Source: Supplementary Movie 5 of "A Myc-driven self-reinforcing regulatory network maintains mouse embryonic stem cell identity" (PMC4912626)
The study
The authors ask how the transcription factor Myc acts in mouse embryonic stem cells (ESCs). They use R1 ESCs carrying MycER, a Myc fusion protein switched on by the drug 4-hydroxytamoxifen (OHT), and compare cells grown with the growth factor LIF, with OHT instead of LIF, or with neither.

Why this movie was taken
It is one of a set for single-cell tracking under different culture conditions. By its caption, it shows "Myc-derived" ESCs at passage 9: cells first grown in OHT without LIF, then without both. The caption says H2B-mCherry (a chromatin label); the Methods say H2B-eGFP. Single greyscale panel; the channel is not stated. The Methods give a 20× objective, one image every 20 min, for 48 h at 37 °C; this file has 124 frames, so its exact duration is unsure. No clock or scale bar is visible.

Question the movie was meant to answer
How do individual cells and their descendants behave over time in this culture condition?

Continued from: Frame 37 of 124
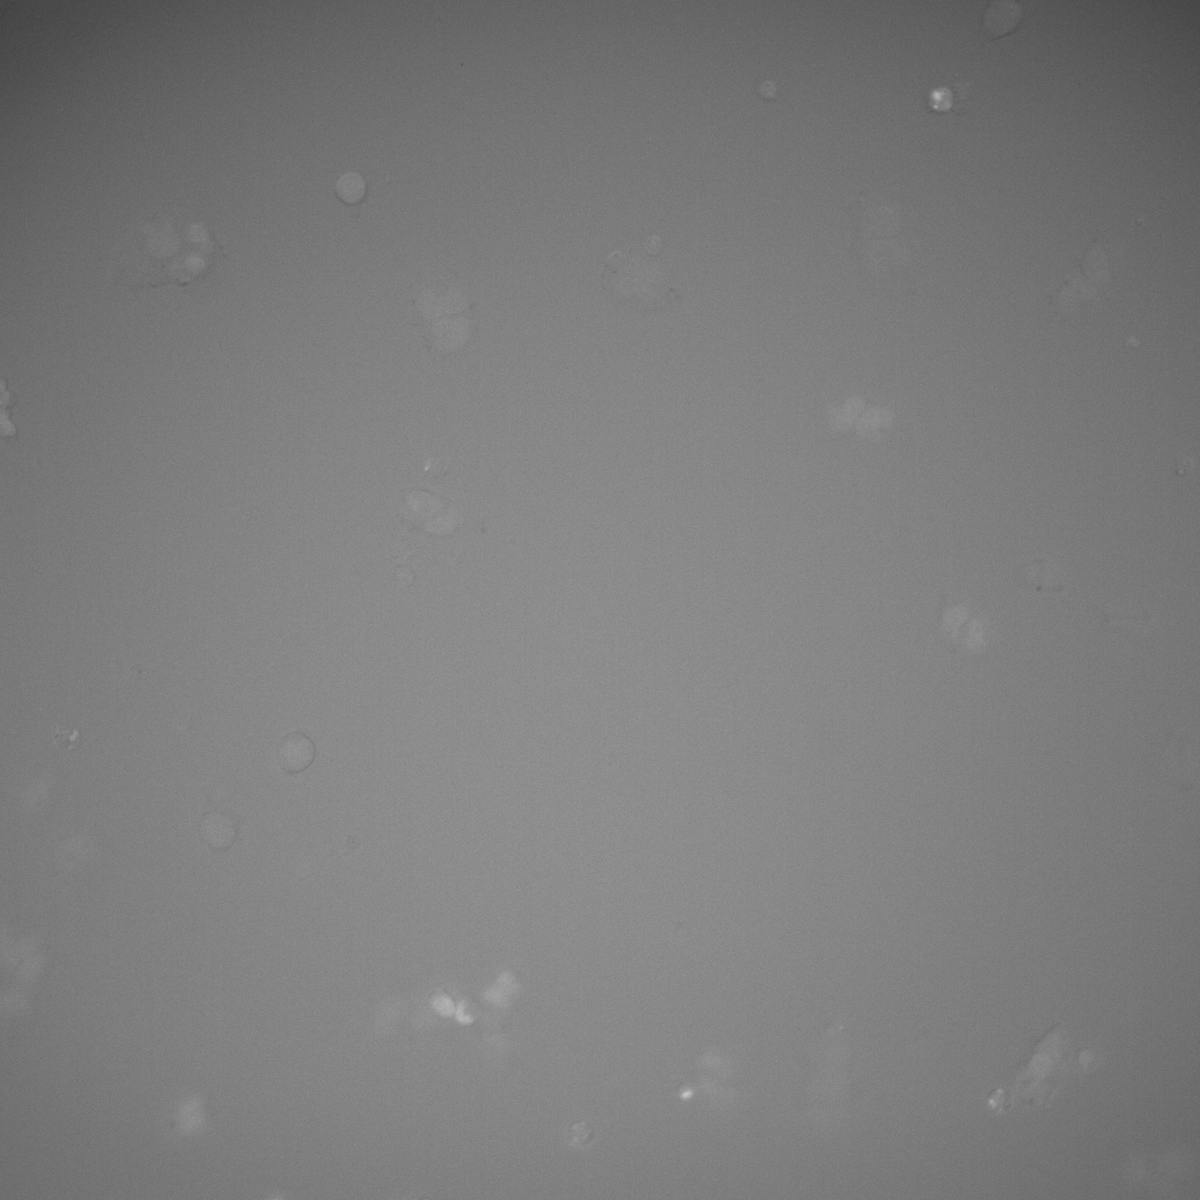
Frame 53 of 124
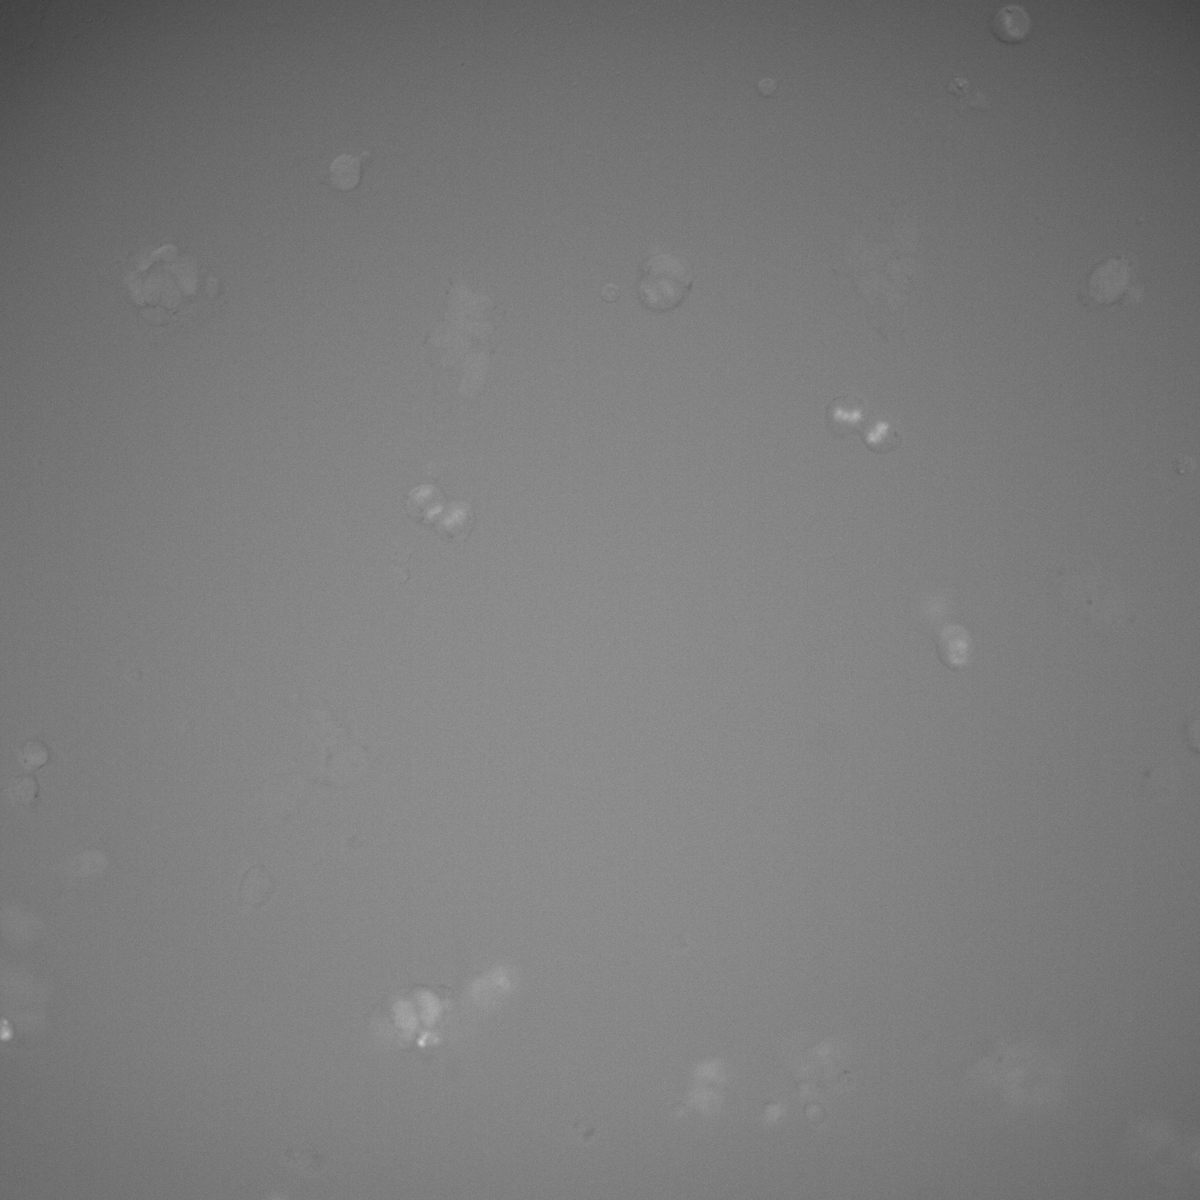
At least one family has reached a second round of division. Left of centre, the two daughters of the frame 21 anaphase stayed together, and both now appear to be in mitosis: one has two separating chromatin bars, the other a single condensed plate. About 32 intervals separate these divisions, roughly 11 h at 20 min each, within the short cycle known for ESCs. Their near-synchrony probably reflects shared timing from birth. In the right-hand group, two touching cells also rounded between frames 50 and 53, each with a bright bar; the bars are not parallel, favouring two metaphases over one telophase.

The bright lower-left bodies became two larger adjacent nuclei, supporting my daughter reading, but a bright body beside them pulled away by frame 44 and broke into granules, so this family also loses members. The two round cells above them divided at about frame 39, then flattened into faint, spread cells, so not every family stays compact.

The round, bright upper-right cell condensed and shrank to faint debris without visible daughters, which favours apoptosis. Proliferation therefore persists without LIF or OHT, but lineage survival remains uneven.

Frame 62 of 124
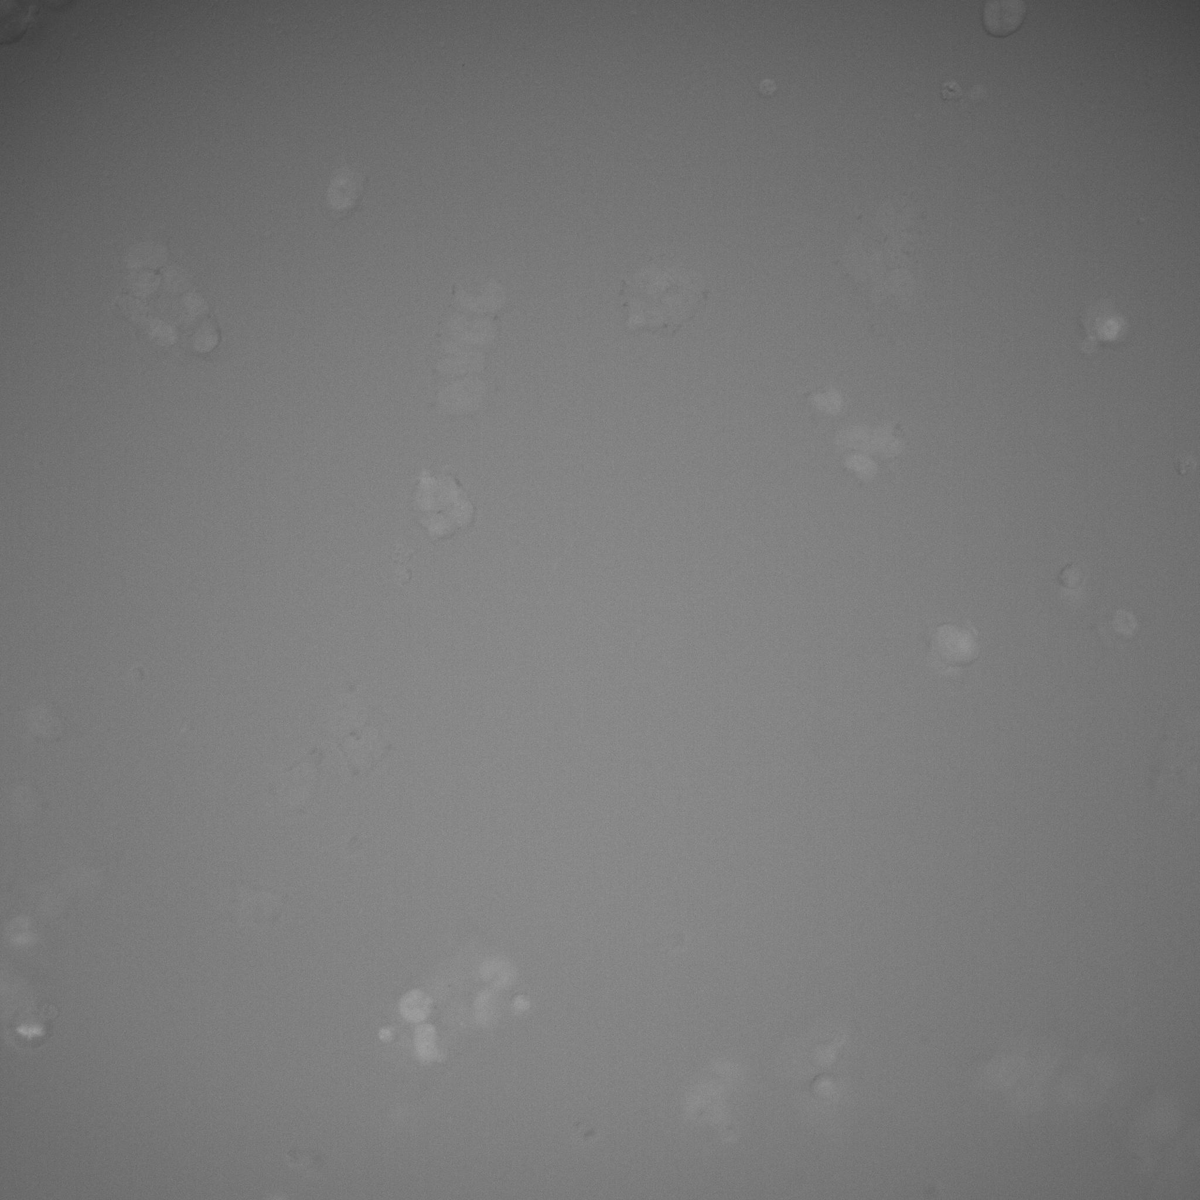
The population has passed through a wave of division, and the new daughters are returning to interphase. In the right-hand family, one plate had split by frame 55 while its neighbour still held a metaphase bar. That bar had separated by frame 56, confirming two metaphases roughly one interval apart. Their progeny's chromatin then dimmed and broadened, but one daughter sits slightly apart from the rest.

The left-of-centre family loosened briefly, with one daughter standing clear at frame 54, then drew back by 57 into about four dim nuclei pressed together, so cell-cell contact re-formed quickly after mitotic rounding. Near the left edge, a faint cell rounded into a clear anaphase at frame 55, gave two daughters by frame 56, then faded as they spread. The upper-left colony has also enlarged after brief chromatin brightening, probably mitosis.

Near the lower-left edge, a rounded cell has just formed a bright bar, suggesting metaphase. At upper right, another cell has a compact bright nucleus and an irregular edge; early apoptosis or mitotic entry remains possible.

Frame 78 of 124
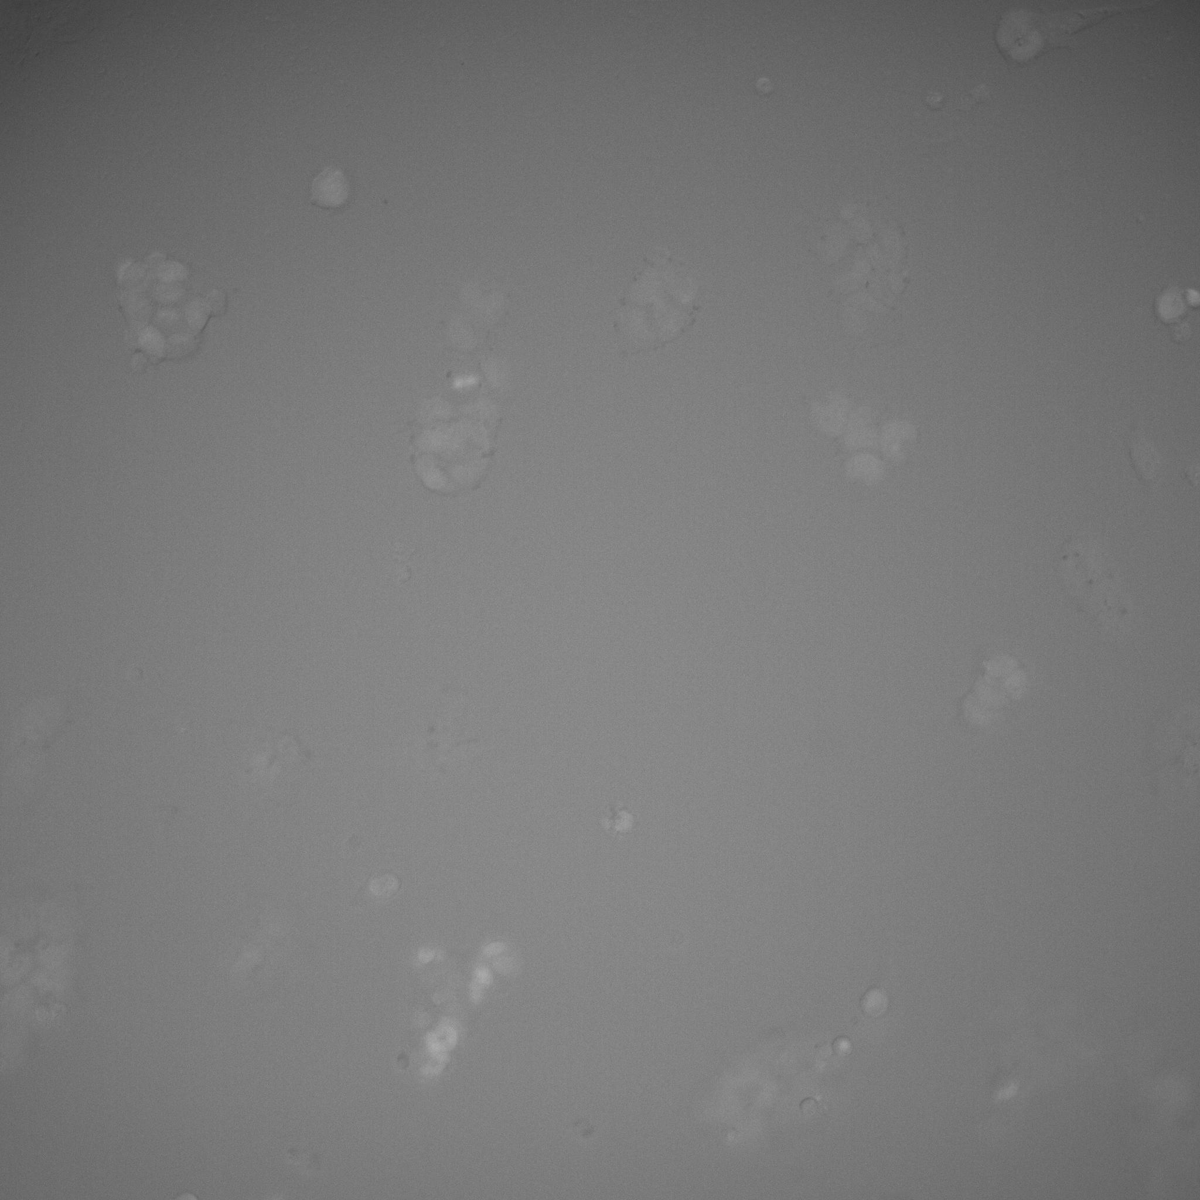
Families are now growing by fusing as well as dividing. The compact left-of-centre colony shifted up against the neighbouring column of cells, which also extended toward it, and the two met by about frame 67. Cell-cell adhesion, probably E-cadherin, likely holds them together, so this colony is no longer one founder's progeny. Cells in the column formed a bright plate at frame 76, and a bar near the junction now suggests another metaphase, but its family is uncertain. In the right-hand family, the daughter that sat apart had rejoined its sisters by frame 66.

The bright lower-left family passed through staggered mitoses: chromatin condensed in one cell by frame 70, and plates appeared in two others at frames 72–73 and 74–75. Nearby flattened cells also rounded up around bars at frames 67 and 70, then spread again, so loss of compactness has not meant cell-cycle exit, though it may still reflect differentiation.

The doubtful upper-right cell did not promptly disintegrate; a round cell and a smaller bright body now lie farther right, leaving division or partial death unresolved.

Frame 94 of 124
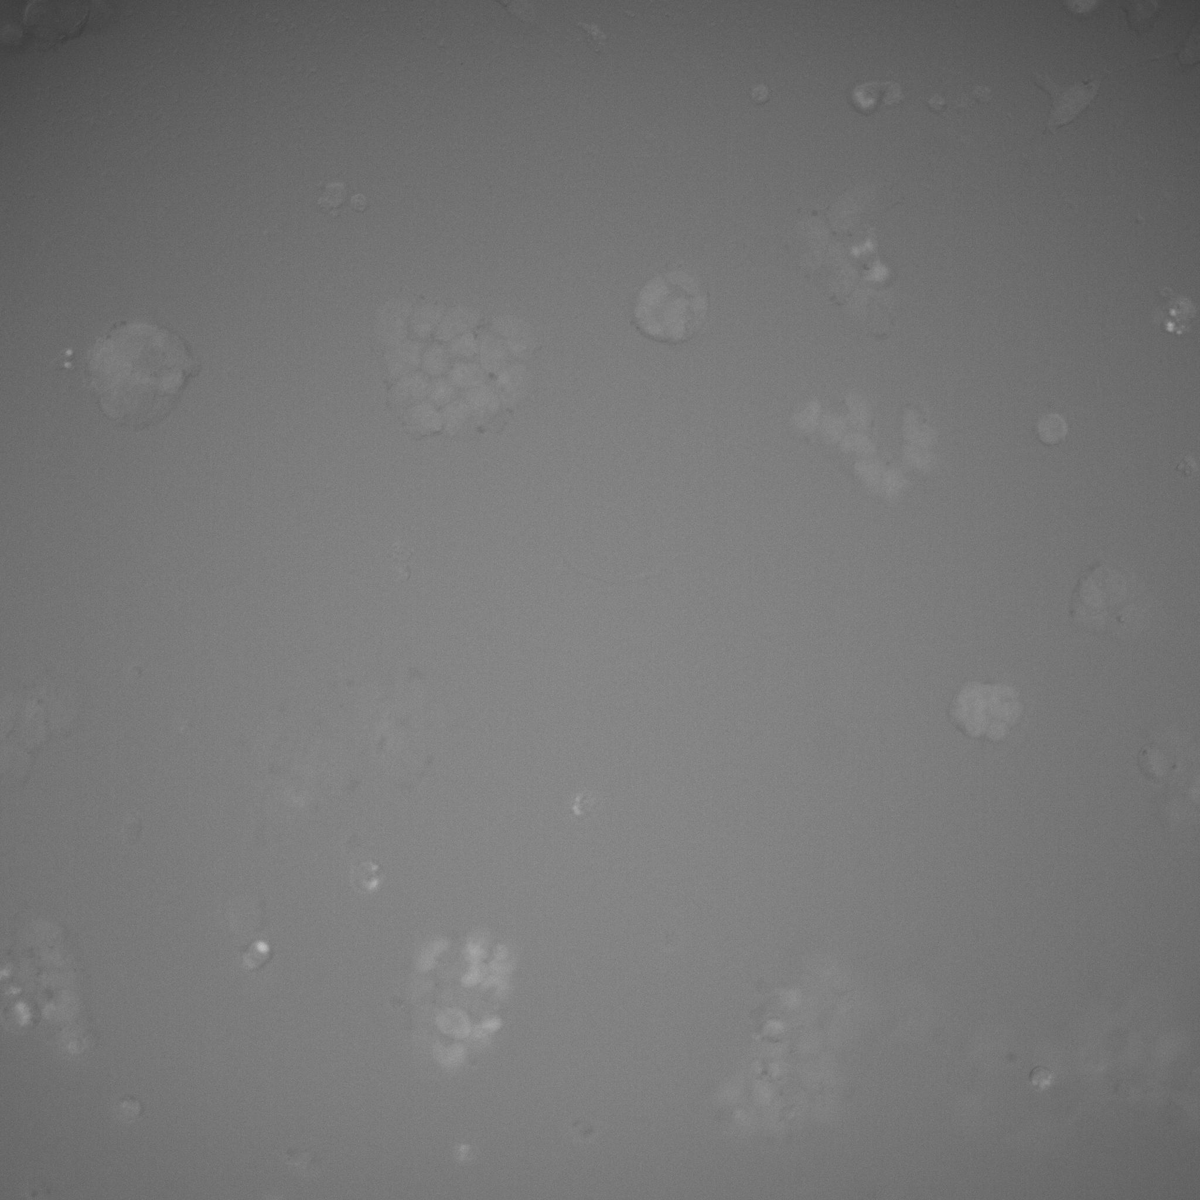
Cell fate now seems to divide between colonies and loners. The right-hand family went through another near-synchronous mitosis: the first plate appeared at frame 84, about four cells were rounded with condensed chromatin by 86–87, and the last daughters separated near 90, then dimmed into a looser group of more nuclei by 94. That is roughly 31 intervals after its last round, about 10 h at 20 min each, so cycling has not visibly slowed. The fused left-of-centre colony showed several bright, probably mitotic cells at frames 85 and 89 and is now a broad cobblestone sheet. The upper-left and upper-central colonies also formed chromatin bars, then tightened to smooth, round outlines, probably through E-cadherin and cortical tension. Small bright bodies outside the former suggest it shed dying cells.

Isolated cells fared worse. The lone upper-left cell blebbed from frame 79 and was in fragments by 82. Of two near the lower-left family, one held a clear metaphase plate at frame 82, then collapsed by 84 into a bright body among blebs, so it probably died in mitosis; the other condensed at 85–86 and did not recover. Granules now at the far right favour apoptosis for the doubtful cell, if it is the same one. Contact may support survival, though this is only a correlation.

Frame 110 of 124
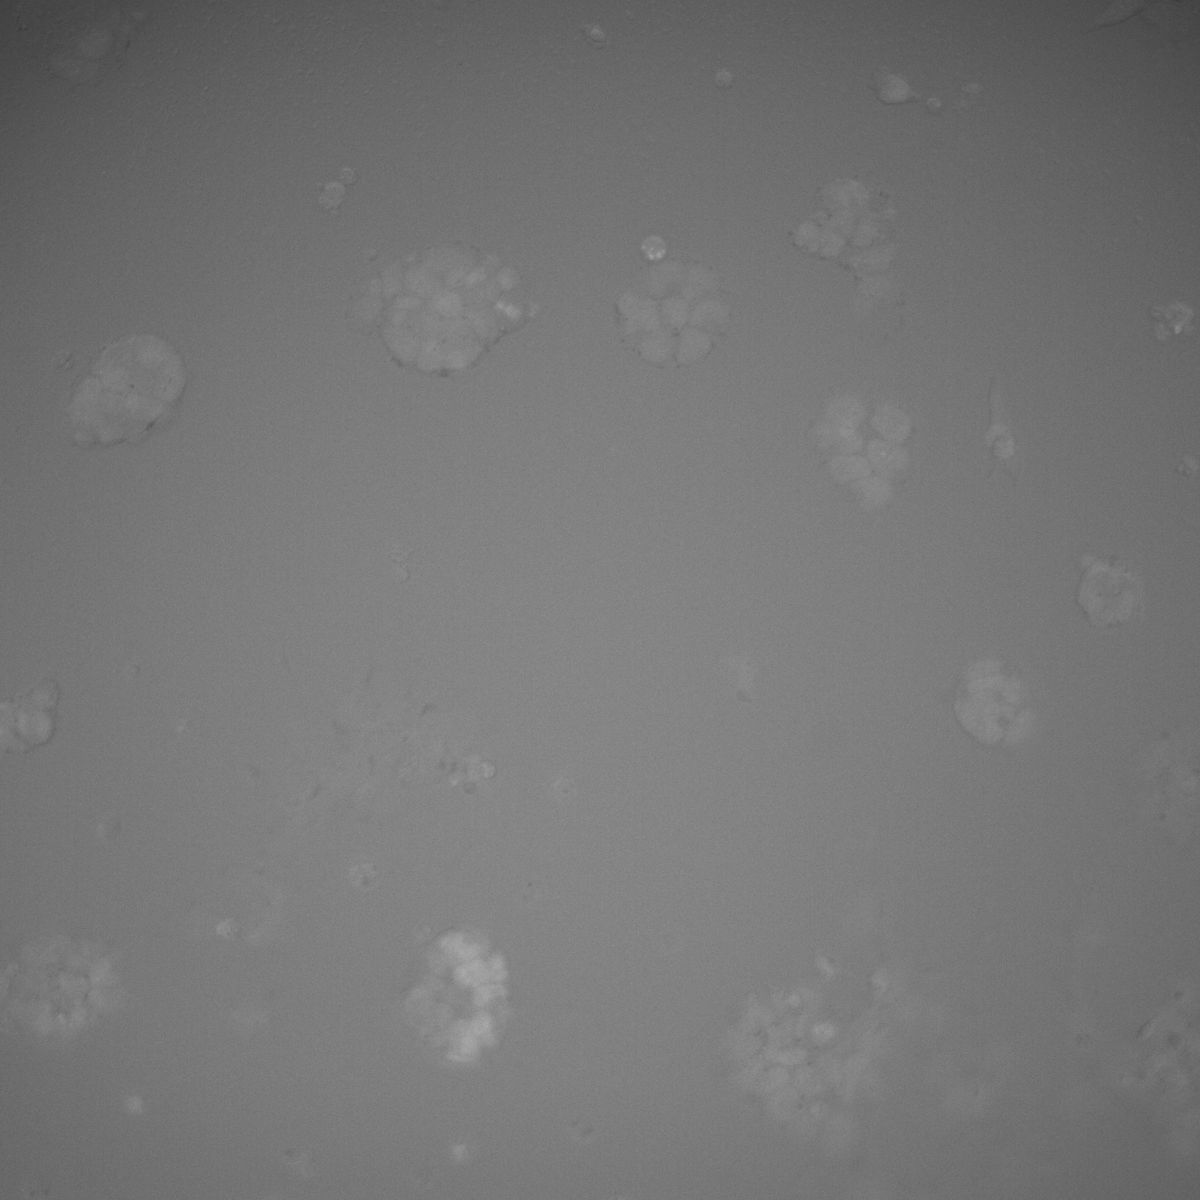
Flattened cells in the lower-left region are still cycling. Between frames 97 and 99, several that were nearly invisible rounded up together, then spread back to faint outlines by 102–105. Close by, another flattened cell rounded at 102, held two parallel, separated chromatin bars at 103 and was two cells at 104, while a neighbour's bar at 102–103 also gave way to two cells. These divisions strengthen the idea that loss of compactness is not cell-cycle exit.

Colonies are also reshaping through contact. The loose right-hand family drew together into a tight cluster but lost at least one member: a cell condensed at about frame 100 into a bright, compact body, formed no clear plate or daughters, and was gone by 110, which favours pyknosis over mitosis. About six cells remain visible. The fused colony rounded from a flat sheet, probably under cortical tension and E-cadherin adhesion, with bright chromatin bars at its edge at 107 and a bright pair at 110. The upper-central colony instead broadened into a rosette of distinct cells; a granular round body now beside it may be a shed, dying cell.

The two condensed loners faded to debris, supporting death. But a lone round cell on the right spread into a spindle by 110, and family members also die, so contact does not decide survival alone.

